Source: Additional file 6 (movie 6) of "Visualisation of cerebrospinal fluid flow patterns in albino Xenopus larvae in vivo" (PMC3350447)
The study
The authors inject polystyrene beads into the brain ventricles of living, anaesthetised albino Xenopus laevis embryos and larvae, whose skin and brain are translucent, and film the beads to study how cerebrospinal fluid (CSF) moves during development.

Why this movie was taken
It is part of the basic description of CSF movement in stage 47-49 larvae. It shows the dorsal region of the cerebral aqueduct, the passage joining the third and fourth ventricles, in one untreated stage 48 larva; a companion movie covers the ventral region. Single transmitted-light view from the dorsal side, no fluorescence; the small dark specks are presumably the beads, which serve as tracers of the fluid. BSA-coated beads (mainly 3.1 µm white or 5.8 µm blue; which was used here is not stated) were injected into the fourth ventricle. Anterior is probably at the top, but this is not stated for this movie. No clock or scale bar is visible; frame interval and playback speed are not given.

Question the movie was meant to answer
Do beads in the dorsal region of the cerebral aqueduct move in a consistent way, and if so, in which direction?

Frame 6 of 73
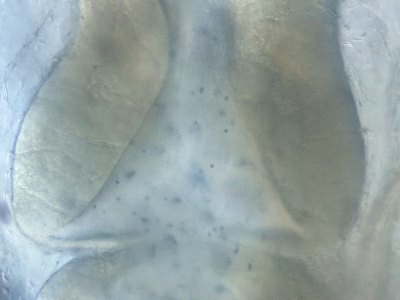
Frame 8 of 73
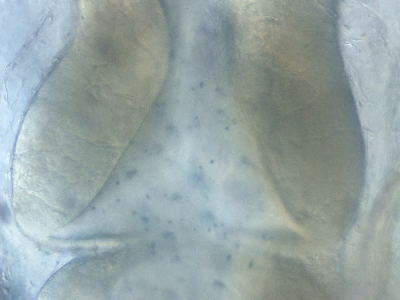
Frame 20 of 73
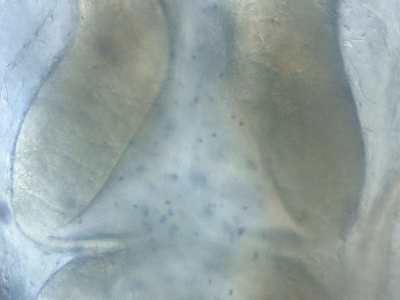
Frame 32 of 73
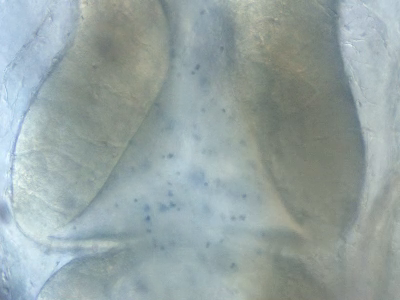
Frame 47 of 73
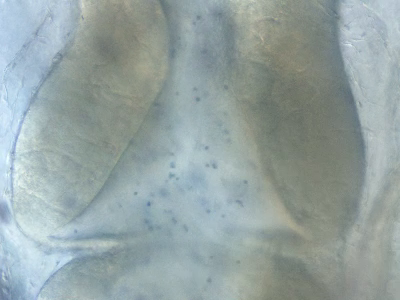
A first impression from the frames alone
A regular seven-frame light-transmission rhythm in the tissue of one side. Seen: the kymograph alternates bright and dim bands, and the bright phases end at about frames 10, 17, 24, 31, 38, 44, 51, 58, 65 and 72. The modulation reaches the lobe edge, the fold and the lobe tissue along the sampled line, while the edges stay in place. The notes found it almost absent over the other lobe. Inference: blood volume in or below this part of the brain, or the heart in the light path, changes how much light passes. One-sidedness argues against simple lamp flicker. If it is cardiac, an unlabelled CSF movie also carries a heartbeat readout.

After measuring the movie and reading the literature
Heartbeat shadow on one side of tadpole brain
In a film of fluid moving through a tadpole's brain, one corner brightens and dims regularly, most likely because the heart or a large vessel beats in the light path, and in two of the four films tested the beads also swing slightly at that rate.

Two tests the claims need could not be run: filming the heart with the brain, and stopping the heart. The cause is therefore inferred.

What is seen is firm. In the lower right of this film of the passage between two brain cavities, tissue brightness oscillates by up to 8.6% of its mean, with 10 of 10 peaks 6-7 frames apart. The matching left-hand point varies by 0.24%. Tissue edges move only about 0.02 pixel at this rate. A lamp cannot flicker in one corner, and so little motion cannot produce such a swing.

The likeliest source is the heart, or a large vessel, beating in the light path. The companion film of the deeper part of the passage, evidently the same larva, shows the same patch and rate. Two third-ventricle films carry a weak rhythm at nearly the same rate, about twice as strong in blue as in red, as blood would give. That makes 4 of 6 films with the main one; the strong patch is in only 2. The two fourth-ventricle films lack the rhythm, although a comparable injected one would have been detected. They may be other larvae or fields out of the heart's shadow. Colours change almost equally in the core, which favours a moving shadow over blood content alone, but the surround is blood-like. Legend durations imply about 15 frames per second, hence about 130 beats per minute.

I also asked whether the fluid feels the beat. Here the evidence is mixed, and 2 of 4 films count against it. In the main film the beads' axial velocity varies at the same rate, above a shuffled null, in both halves of the film and after removing tissue motion. In one third-ventricle film the swing is larger, strongest toward the passage, and has the same sign in beads moving forward and backward, which an irregular camera clock would not give. In the other third-ventricle film the effect is mostly the whole brain bobbing. The companion film shows nothing significant and argues against a 6% ripple in speed, though not against a small fixed swing. Whether the films share larvae is unknown.

The source paper's text and Figure 3 show no heart rhythm. Heart rate from pixel brightness is routine in fish embryos, so the main finding is a known kind in an unremarked place. What might be new is the swing: Xenopus work found flow unchanged without a heart and pulsation only near the hypothalamus. A small back-and-forth swing need not change mean flow, so the two can both hold. Filming heart and beads together, with time stamps, would decide.

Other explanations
1. Lamp or exposure flicker: about 1%. Against: 8.6% versus 0.24% in one field, place-dependent phase. For: similar frequencies in four movies.
2. Drift, focus or tissue motion: about 3%. For: real axial bobbing at this rate. Against: about 0.02 px only; patch ignores anatomical edges.
3. Blood volume in brain tissue as main source of the core: about 20-25%. For: blue/red 1.5-1.7 around it. Against: near-neutral core.
4. Gill or buccal pumping: about 4%. For: periodic and below the head. Against: anaesthetised larva, blood-like colour in S4/S2.
For the bead swing: frame-timing jitter would push forward- and backward-moving beads in opposite directions; in S4 both groups swing the same way (phase within 0.4 rad), so jitter is unlikely there, but is not excluded in S6, where almost all beads move one way. Whole-brain bobbing explains S2 and part of S6 and S4.

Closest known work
Nearest for the rhythm: PMC11630063 (opened), heart rate by Fourier analysis of pixel intensity in medaka video; same principle. New here only: an unremarked instance over a tadpole brain in a CSF film. PMC6333808 (search opening only): the same in bright-field zebrafish.
Nearest for the bead swing: PMC7731788 (opened; Xenopus tropicalis): same aqueduct directions; heart removal at stage 46 left flow and aqueduct speeds unchanged; with cilia slowed at stage 49, weak pulsation only near the hypothalamus. Left as new: a possible small axial swing at the rhythm's frequency with cilia active.
PMC3848805 (opened): cilia held to be the sole driver; cites heart-slowing anaesthesia reducing flow. PMC4915066 (opened): zebrafish CSF movement partly depends on heartbeat. Olstad et al. (pulsatile zebrafish aqueduct flow) known only through PMC7731788. PMC11406323 (opened): counted Xenopus heart rates, no absolute value in the passages read.

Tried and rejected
Rejected: lamp flicker, image motion and repeated frames for the rhythm.
Corrected from my first version: (a) S8 and S9 lack the rhythm despite enough sensitivity. (b) I wrote that S7 could not exclude a 6% speed ripple; injection found 6% in 57 of 60 trials, so S7 speaks against a ripple proportional to speed (along-path 0.057, p 0.38). A fixed axial swing of about 0.09 px/frame would sit at S7's 95% null (0.089) and is not excluded. (c) The ripple does not follow bead speed in S4 or S2 along the path either (p 0.18, 0.57); what survives is an axial swing.
Other results against: S2's bead signal is mostly whole-tissue bobbing (0.25-0.31 px/frame; 0.267 falls to 0.059) and its top frequency is 0.26. Optical flow in S6 gave 0.059 in static left tissue. First ripple values (0.12-0.13) were inflated by the missing frame. S7 was not sharper as predicted. A first colour script crashed.

